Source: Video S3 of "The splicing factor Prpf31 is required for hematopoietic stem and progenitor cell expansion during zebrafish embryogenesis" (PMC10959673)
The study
The authors use a CRISPR/Cas9 prpf31 knockout zebrafish line and compare homozygous mutants with their wild-type siblings (prpf31+/+ from crosses of prpf31+/- parents). They examine blood formation at several embryonic stages with in situ hybridization, cell stains, transgenic reporters and live imaging.

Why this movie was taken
It is one of four live recordings of blood circulation, covering siblings and mutants at 36 hours and at 3 days postfertilization (dpf). This one is a live sibling (control) at 3 dpf, the partner of a mutant movie at the same age. It is a single panel of one whole animal, apparently in transmitted light, recorded on an Olympus BX53 microscope. No fluorescent marker or stain is mentioned; dark and light reflect the natural appearance of the animal. About half of the 746 frames are duplicates. Frame interval, total real duration and scale are not given, and no clock or scale bar is visible in the first and last frames.

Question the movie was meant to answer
What does blood circulation look like in a control animal at this age, and can moving blood cells be seen, where and in what amount?

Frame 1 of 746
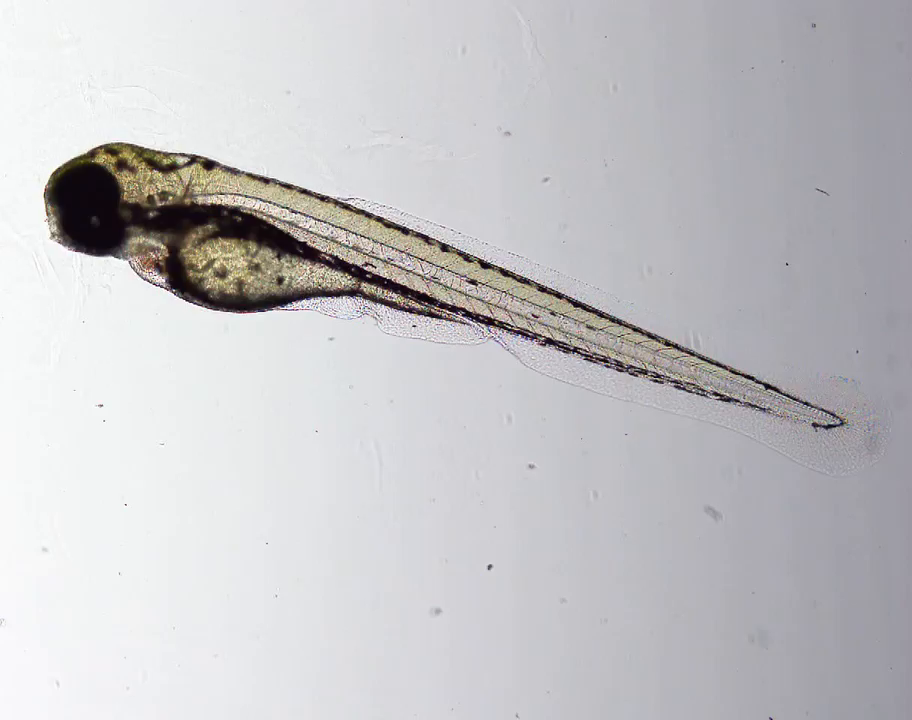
This sibling embryo is running a closed circulation at 3 dpf, and blood is already pooled in its heart. The heart lies beneath the head, between eye and yolk, where a patch with hemoglobin's own tint marks densely packed red cells; no stain is needed because hemoglobin absorbs light. In zebrafish of this age, the ventricle drives blood through the branchial arches into the dorsal aorta, which runs under the notochord. Blood returns through the caudal and cardinal veins, then across the yolk to the atrium. Most circulating cells are still primitive erythrocytes, made on the first day, while stem cells born from the aortic wall are seeding the caudal hematopoietic tissue in the ventral tail.

Prpf31 helps assemble the spliceosome's U4/U6.U5 tri-snRNP, so its loss could impair the making or survival of blood cells. This control sets the baseline: how many cells move, and where.

The embryo looks healthy, with a straight trunk, regular chevron-shaped muscle segments, a pigmented eye, a partly consumed yolk and no obvious swelling around the heart. One still frame cannot show beating or flow, and trunk and tail vessels run beside dense melanophores that may hide their cells.

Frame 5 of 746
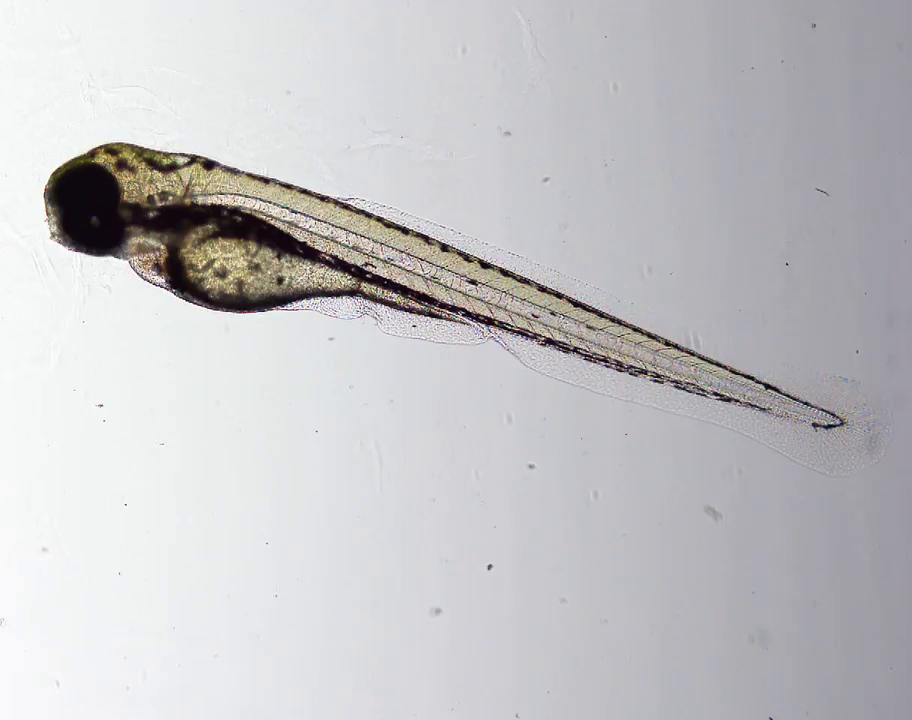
The heart is beating and blood is streaming through the trunk, while the eye, yolk and trunk muscle stay still, so the animal itself did not move. The compact hemoglobin-rich patch of frame 1 thinned and paled step by step, and by frame 5 the lower heart was nearly empty, while the upper part and its yolk side had darkened. The blood I called "pooled" is therefore in transit.

The simplest reading is that one chamber contracted and emptied while another part of the heart filled. Calcium release in the heart muscle drives each contraction, and in zebrafish the wave runs from atrium to ventricle, with valves limiting backflow. Which chamber held the dense patch is uncertain, because the two overlap from the side, and one partial cycle gives no heart rate.

The strong tint swing suggests that this control moves many hemoglobin-filled cells per beat. Below the notochord, two long parallel tracks, the dorsal aorta and the vein beneath it, flicker from frame to frame about seven times more than the neighboring muscle, which marks red cells passing through them.

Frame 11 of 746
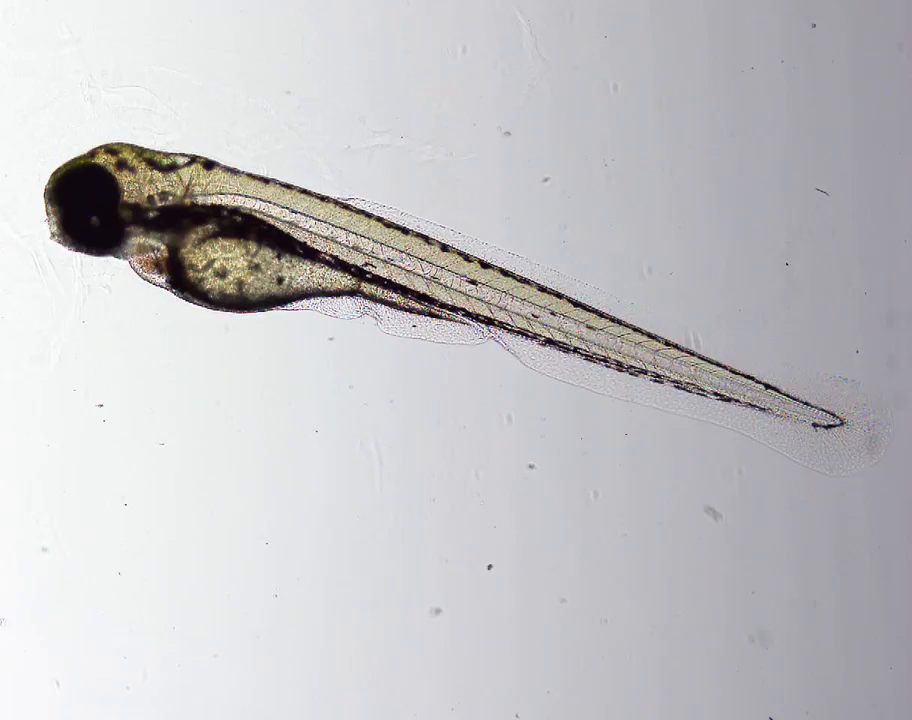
The heart is refilling: between frames 5 and 11, hemoglobin-rich blood gathers again in its lower part. The tint starts as a small concentration beside the yolk, then strengthens and broadens toward the front, while the upper part of the heart, tinted at frame 5, becomes paler. Loss in one part with gain in the other suggests two compartments in opposite phases, as expected when atrium and ventricle alternate.

Two readings remain open: venous blood entering a relaxing atrium low in the heart, or a contracting atrium above filling a relaxing ventricle below. The chamber walls and valve cannot be resolved, so growth from the yolk side alone does not decide between them. Relaxation probably follows as the muscle cells pump calcium back into their stores, letting the chamber expand.

Red cells keep streaming along the dorsal aorta and the vein below it while the muscle beside them is motionless. Emptying, refilling and running vessels together rule out red cells merely trapped in the heart. Without a true frame interval, the beat has no measurable rate.

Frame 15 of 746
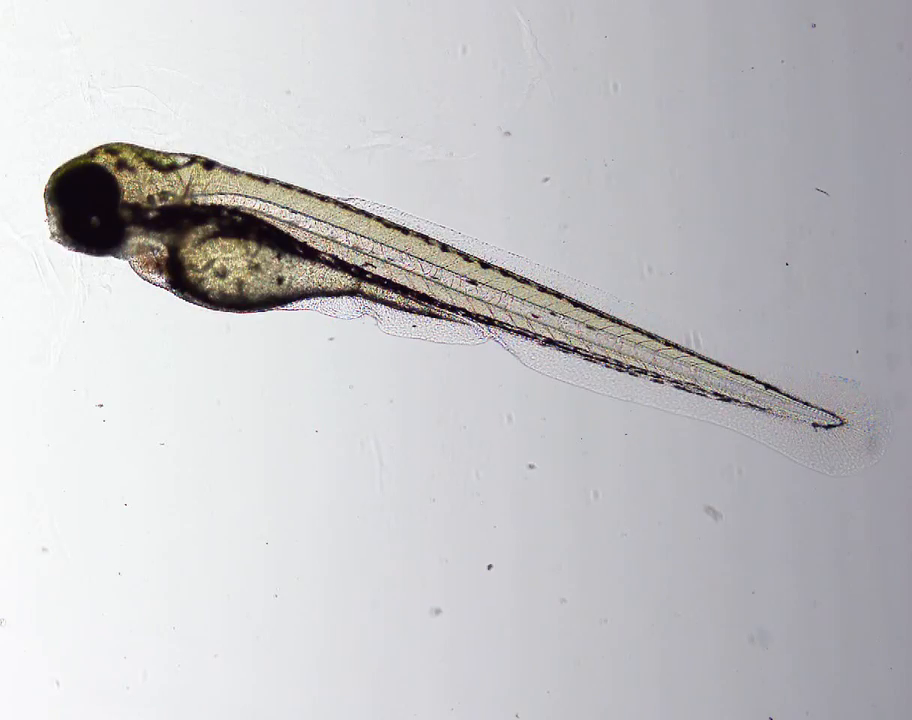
The lower heart is holding its load: at frame 15 it is as full of red cells as at frame 11. Its depth of tint has barely changed since then, the upper heart stays pale, and no new emptying has begun. After a quick emptying and a quick refill, the lower chamber is probably in its longer, filled part of the cycle, waiting for the next contraction. Small differences in how the tint is spread could come from red cells swirling inside the chamber or from its walls sliding over each other.

The circulation is directly visible well beyond the heart. Dark cells move along the dorsal aorta and along the vein beneath it, and a thinner vessel over the yolk and gut, probably subintestinal, also flickers with passing cells. The muscle segments and pigment cells around them hold still, so these changes come from blood and not from movement of the animal. Pigment hides parts of the vein, but not the stream as a whole.

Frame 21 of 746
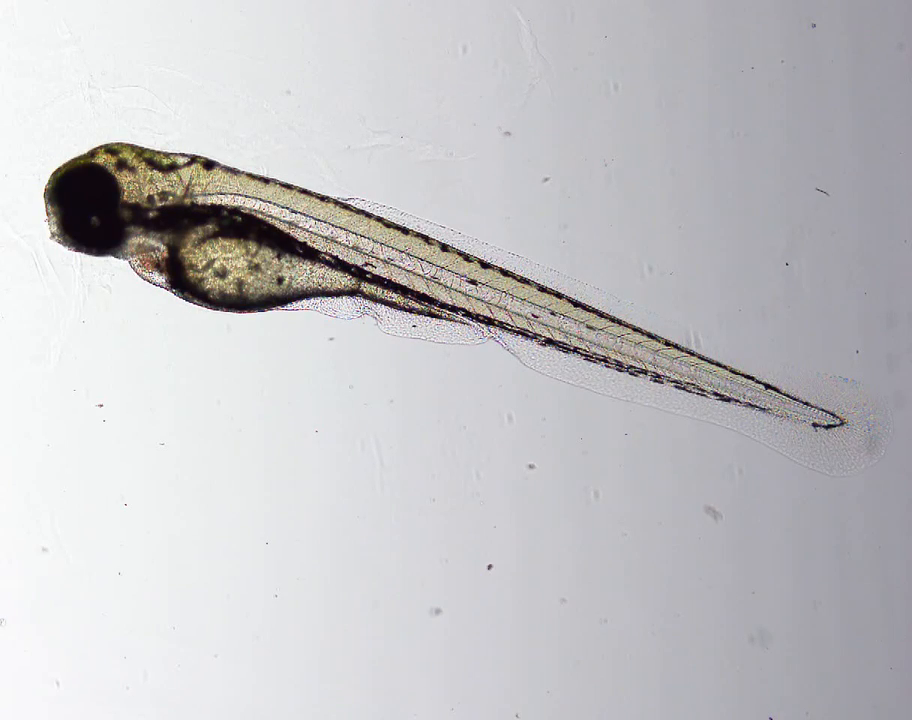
The lower heart is at its fullest: by frame 21 the hemoglobin tint is strong and sharply gathered low in the heart and along its yolk side, and the upper heart is still pale. It has stayed full since about frame 9, so only one emptying, near frame 5, has occurred since the full phase of frame 1. One beat therefore takes roughly twenty file frames: a short emptying, a short refill and a long filled phase. With about ten distinct images per beat the cycle is well sampled, though it gives no rate in real time.

The trunk now shows the circuit's two directions. Dark cells travel tailward in the dorsal aorta just below the notochord and headward in the vein beneath it, at about half the aortic speed in the tail. These opposite streams are the direct sign that blood leaving the heart returns to it, as expected for a closed loop at this age. The tail muscle holds still around them.

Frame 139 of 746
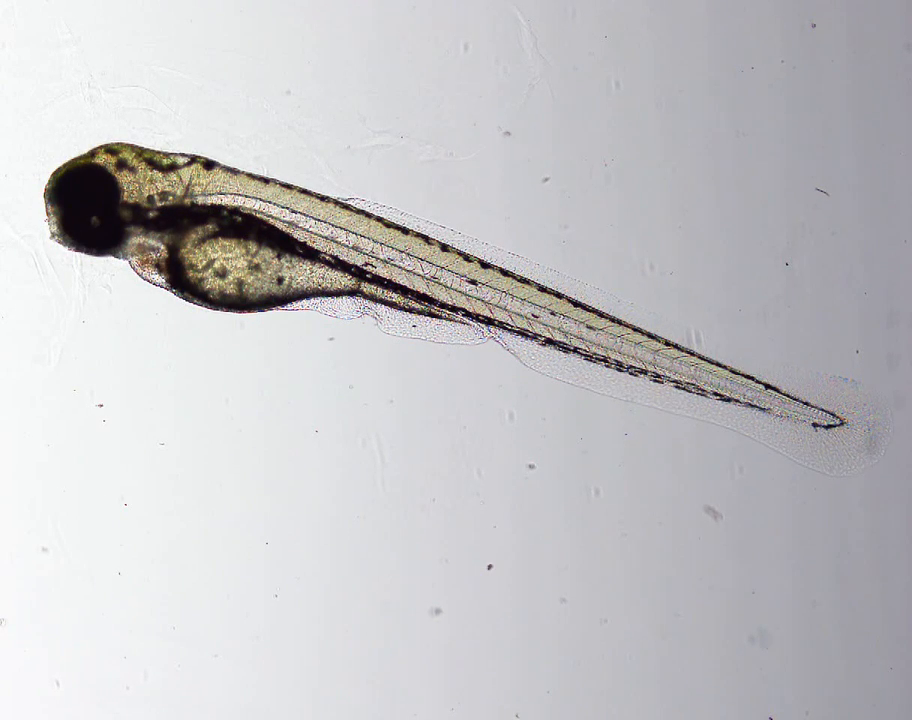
The heart keeps pumping steadily, and this control shows no sign of losing red cells or circulatory strength. Since frame 21 the lower heart has emptied six times, near frames 25, 45, 63, 83, 103 and 121, about nineteen file frames apart, and has refilled each time. After the emptying near frame 121 it was full again by about 127 and stayed full to 137.

At frame 139 the lower heart is just starting to pale while the upper part darkens, so a new emptying is beginning and this is not a lasting drop. Such repeatability implies that venous return matches output and that pacemaker cells, probably at the inflow end of the atrium, are firing regularly. The heart region shows no new swelling, which argues against fluid backing up.

Tailward flow in the dorsal aorta and headward flow in the vein continue throughout. Red cells also pass now and then through some thin intersegmental vessels between the muscle blocks and through vessels of the head and branchial region, so perfusion reaches beyond the main trunk loop.

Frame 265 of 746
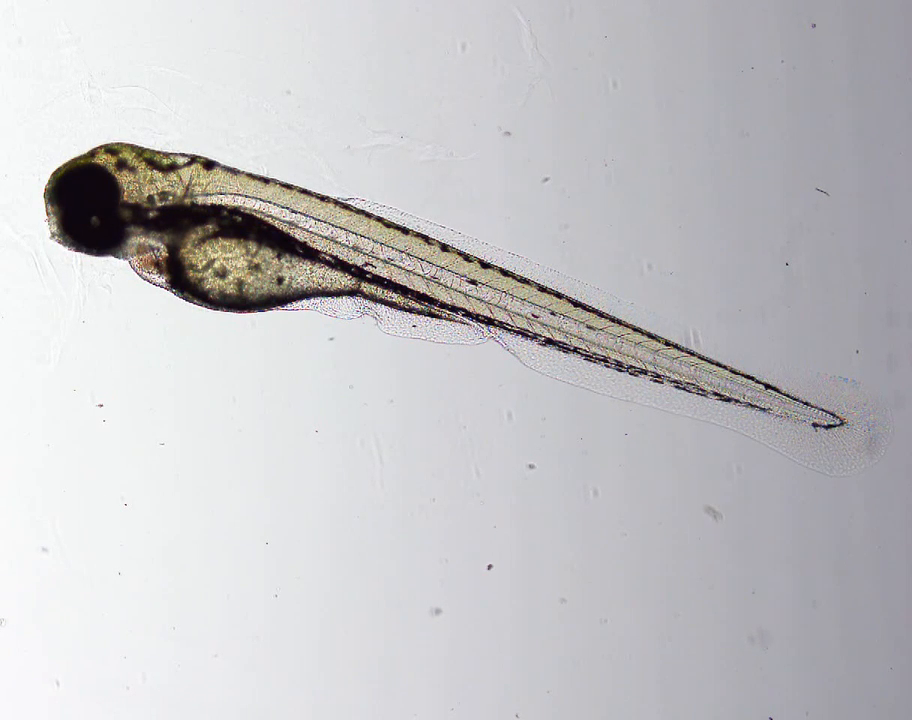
The control heart is still moving a dense load of red cells, with no visible decline since frame 139. At frame 265 its lower part is full again: the hemoglobin tint spans that region and meets the yolk side, while the upper heart is at an intermediate tint. The stronger lower tint than at frame 139 reflects a fuller phase of the beat, not extra blood. The lower heart was emptiest around frame 257 and regained dense tint by about 261-265, the last of seven regular emptyings in this stretch.

The outline around the heart is unchanged, which again argues against fluid backing up. Red cells keep streaming tailward in the dorsal aorta and headward in the vein, with no slowing visible since frame 139. This steadiness reports pumping and venous return, but says little about blood production: circulating red cells before 4 dpf are mainly primitive ones (PMC10281259), so a short recording would not reveal a failing new supply. That question needs the same-age mutant for comparison.

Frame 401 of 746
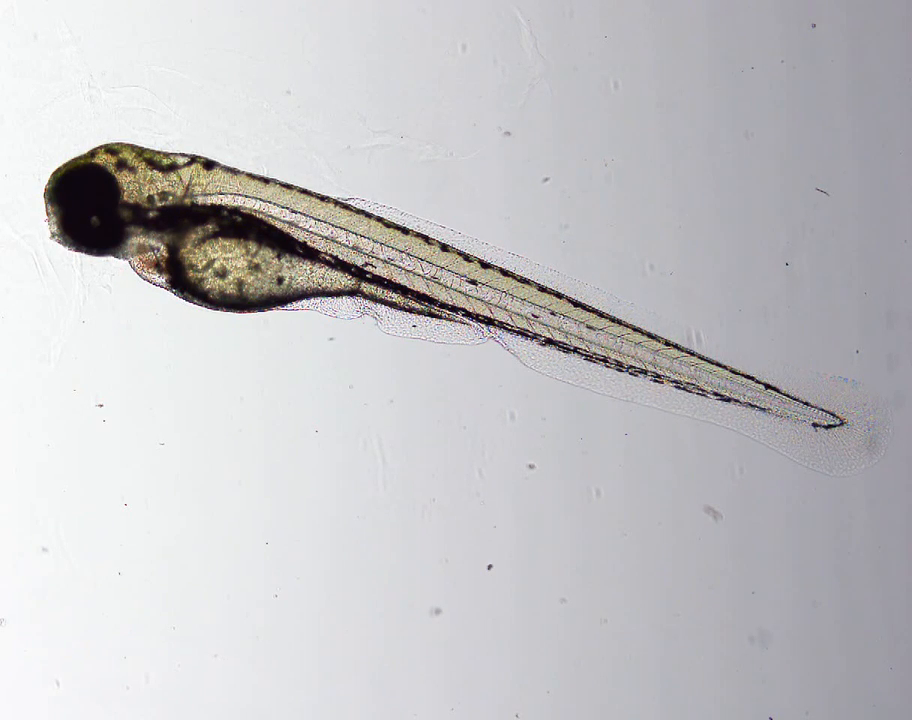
The control heart is still pumping hemoglobin-rich blood, and its state has not visibly changed since frame 265. Frame 401 catches it refilling: the lower heart was emptiest near frame 395, and strong red-cell tint has returned to its center and yolk side while the front margin is still slightly paler. This was the seventh emptying since frame 265, at the same spacing as before. The heart's outline is unchanged, with no sign of fluid building up around it.

Zebrafish embryos lacking red cells can survive to larval stages (PMC10281259), probably because oxygen diffuses through the skin. A steady beat alone is therefore weak evidence of normal blood. A better baseline for judging the mutant is the stream of red cells outside the heart: in this control the aorta carries cells tailward and the vein carries them headward without interruption, and a thin vessel over the yolk and gut is perfused as well. None of this gives a cell count. The tail's muscle and pigment pattern holds still.

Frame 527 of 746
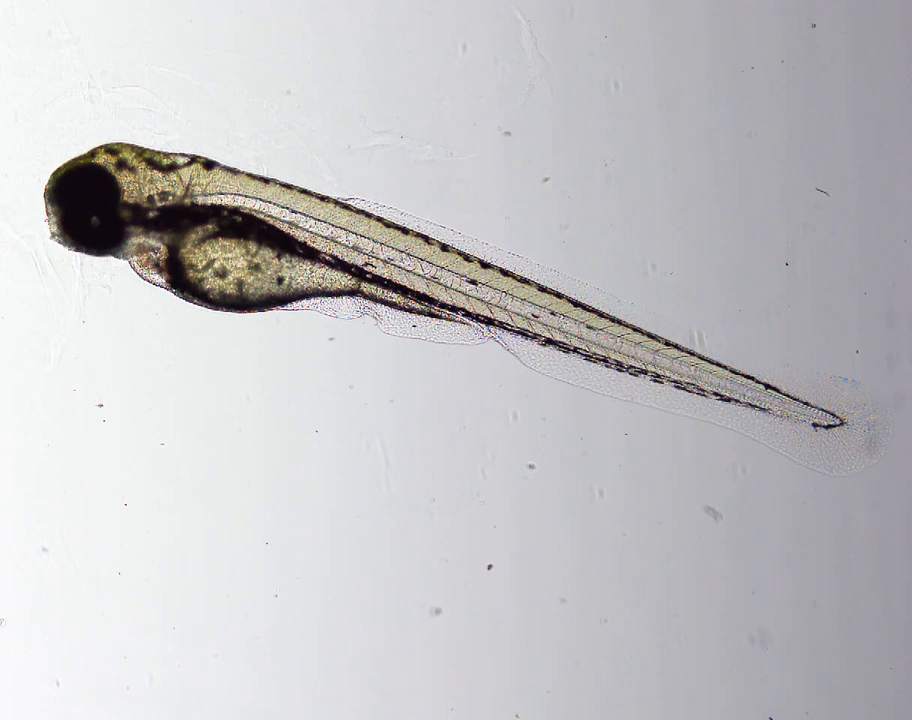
The control heart is still beating and its overall condition has not visibly changed since frame 401. Frame 527 catches it emptying: the hemoglobin tint low in the heart is thinning and scattered, and the upper part has darkened as the lower part lost blood. Frame 5 showed nearly the same distribution, so this is a recurring phase and not a loss of red cells. A brownish band along the yolk remains, but its darkest part hardly changes through the beat, so much of it is probably fixed pigment or the yolk's edge and not moving blood.

Because one healthy heart can look rich or poor in red cells within a single beat, a pale heart in one still of the mutant would not show anemia. A fair comparison needs matching phases, or the deepest tint reached over several beats.

The heart's outline shows no new swelling. In the trunk, muscle and pigment cells hold still while red cells keep streaming tailward in the aorta and headward in the vein, and some intersegmental vessels show cells passing.

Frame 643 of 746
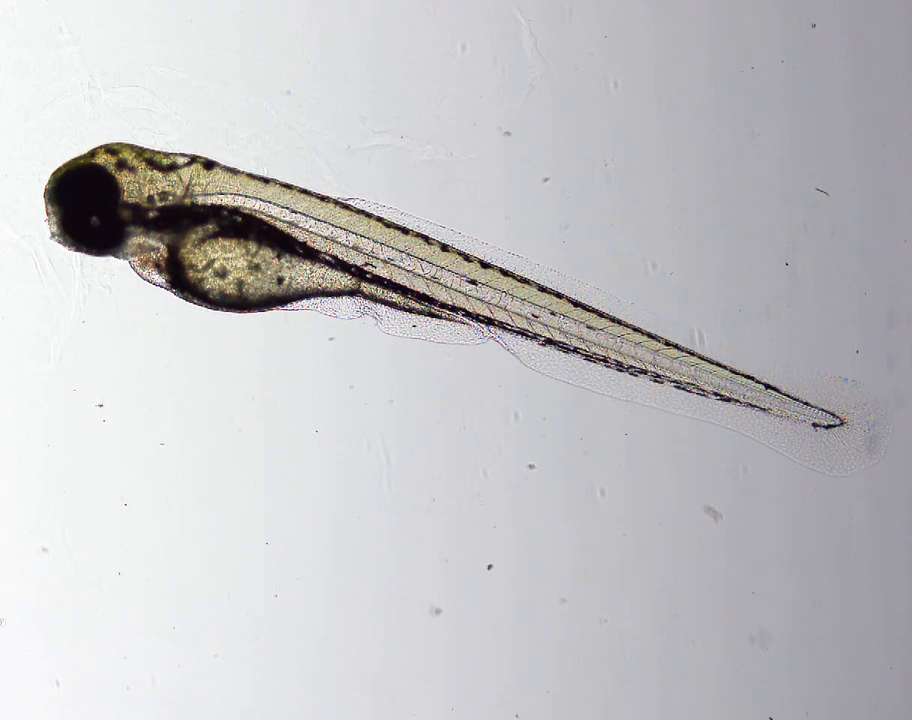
The control heart is still moving dense, hemoglobin-rich blood, and its overall state has not visibly changed since frame 527. The lower heart has refilled after each emptying in between: it was densely tinted just before, near frames 639-641, and at frame 643 it still holds a broad red-brown patch but has begun to pale again. This recovery confirms that the sparse tint at frame 527 was a phase of the beat and not a loss of red cells. The outline around the heart shows no new swelling.

Refilling by itself does not prove venous return, because red cells sloshing between chambers through a leaky valve could look similar. The trunk vessels settle the larger point: cells still run tailward in the dorsal aorta and headward in the vein, so the heart is driving net forward flow around the body. Some backflow inside the heart remains possible, since the valve cannot be seen.

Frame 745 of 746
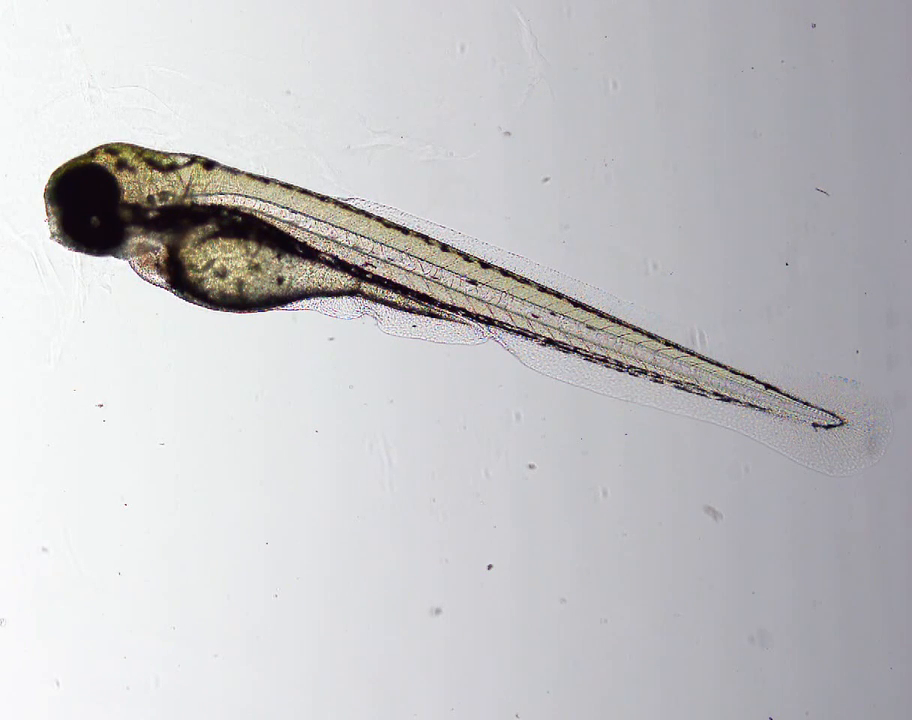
The control heart ends the recording as it began, still moving dense, hemoglobin-rich blood. Frame 745 catches another emptying: the lower heart is paling, while the middle and upper part, which was paler at frame 643, has darkened. This resembles the early emptying at frame 139. It could be an atrium below passing blood to a ventricle above, or a ventricle below ejecting while the atrium or outflow tract above fills, and overlapping chamber walls could contribute. The heart's outline is unchanged and shows no new swelling.

The movie therefore answers its question well in kind, though not in number. Abundant red cells move with each beat in the heart, stream tailward in the dorsal aorta, return headward in the caudal and cardinal veins, and pass through smaller vessels over the gut, between muscle blocks and in the head. A mutant with too few red cells should show a weaker peak tint and sparse or empty trunk vessels, while weak pumping should shrink the swing and slow the stream.

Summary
This control embryo's heart pumps hemoglobin-rich red cells rhythmically throughout the recording and drives them around the body. Because hemoglobin absorbs light, dense blood is visible without a stain. The lower heart empties briefly near frame 5, refills by about frame 9-11, and stays full through frames 15 and 21. Frames 139, 527, 643 and 745 fall at or near the start of later emptyings, and frame 401 during a refill. Thirty-eight emptyings from start to end are spaced about 19.4 file frames apart, with no pause or lasting paling. The upper heart darkens as the lower heart empties, so two compartments alternate, although chamber walls and valves cannot be seen and the lower one could be atrium or ventricle. In the trunk, red cells stream tailward in the dorsal aorta and headward in the caudal and posterior cardinal veins for the whole movie, while muscle stays still. A vessel over the yolk and gut, some intersegmental vessels and vessels of the head and branchial region also carry cells. No swelling develops around the heart.

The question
The movie answers it well in kind. Moving red cells are plain in the heart and in both large trunk vessels, and sparser in the small vessels. Per heartbeat, cells advance about 2-3% of the body length in the aorta and about 1-2% in the veins. Frame-to-frame change in these vessels is several times that of neighboring muscle in every stretch of the movie, which shows abundant cells but gives no count. With no frame interval, heart rate and flow speed in real units are unknown. The same-age mutant movie gives a useful contrast: its heart moves, but over an equal number of distinct images its trunk shows only faint, scattered change and no stream could be traced. Differences in focus, pose and pigment, and one animal each, limit that comparison.

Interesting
First, cells in the aorta above the yolk move fastest about a fifth to two fifths of a beat after the lower heart is emptiest, while the upper heart is paling. This could mean that the upper compartment is the ventricle, or that a pulse from a lower ventricle arrives late through an elastic outflow tract. Confidence in either is low. Fast imaging of gata1:dsRed cells with myl7:GFP heart muscle would decide.

Second, headward flow in the tail's vein shows little pulsation, and is about half as fast as in the aorta. The capillary-like connections between them probably damp the pulse, and a wider venous bed would slow the cells. Confidence is moderate, since pigment covers parts of the vein; imaging labeled vessels and red cells together would test it.

Third, a brownish band along the yolk side barely changes through the beat. It is probably fixed pigment or the yolk's edge and not blood waiting to enter the heart, with moderate confidence. Tracking gata1:dsRed cells there would distinguish the two.

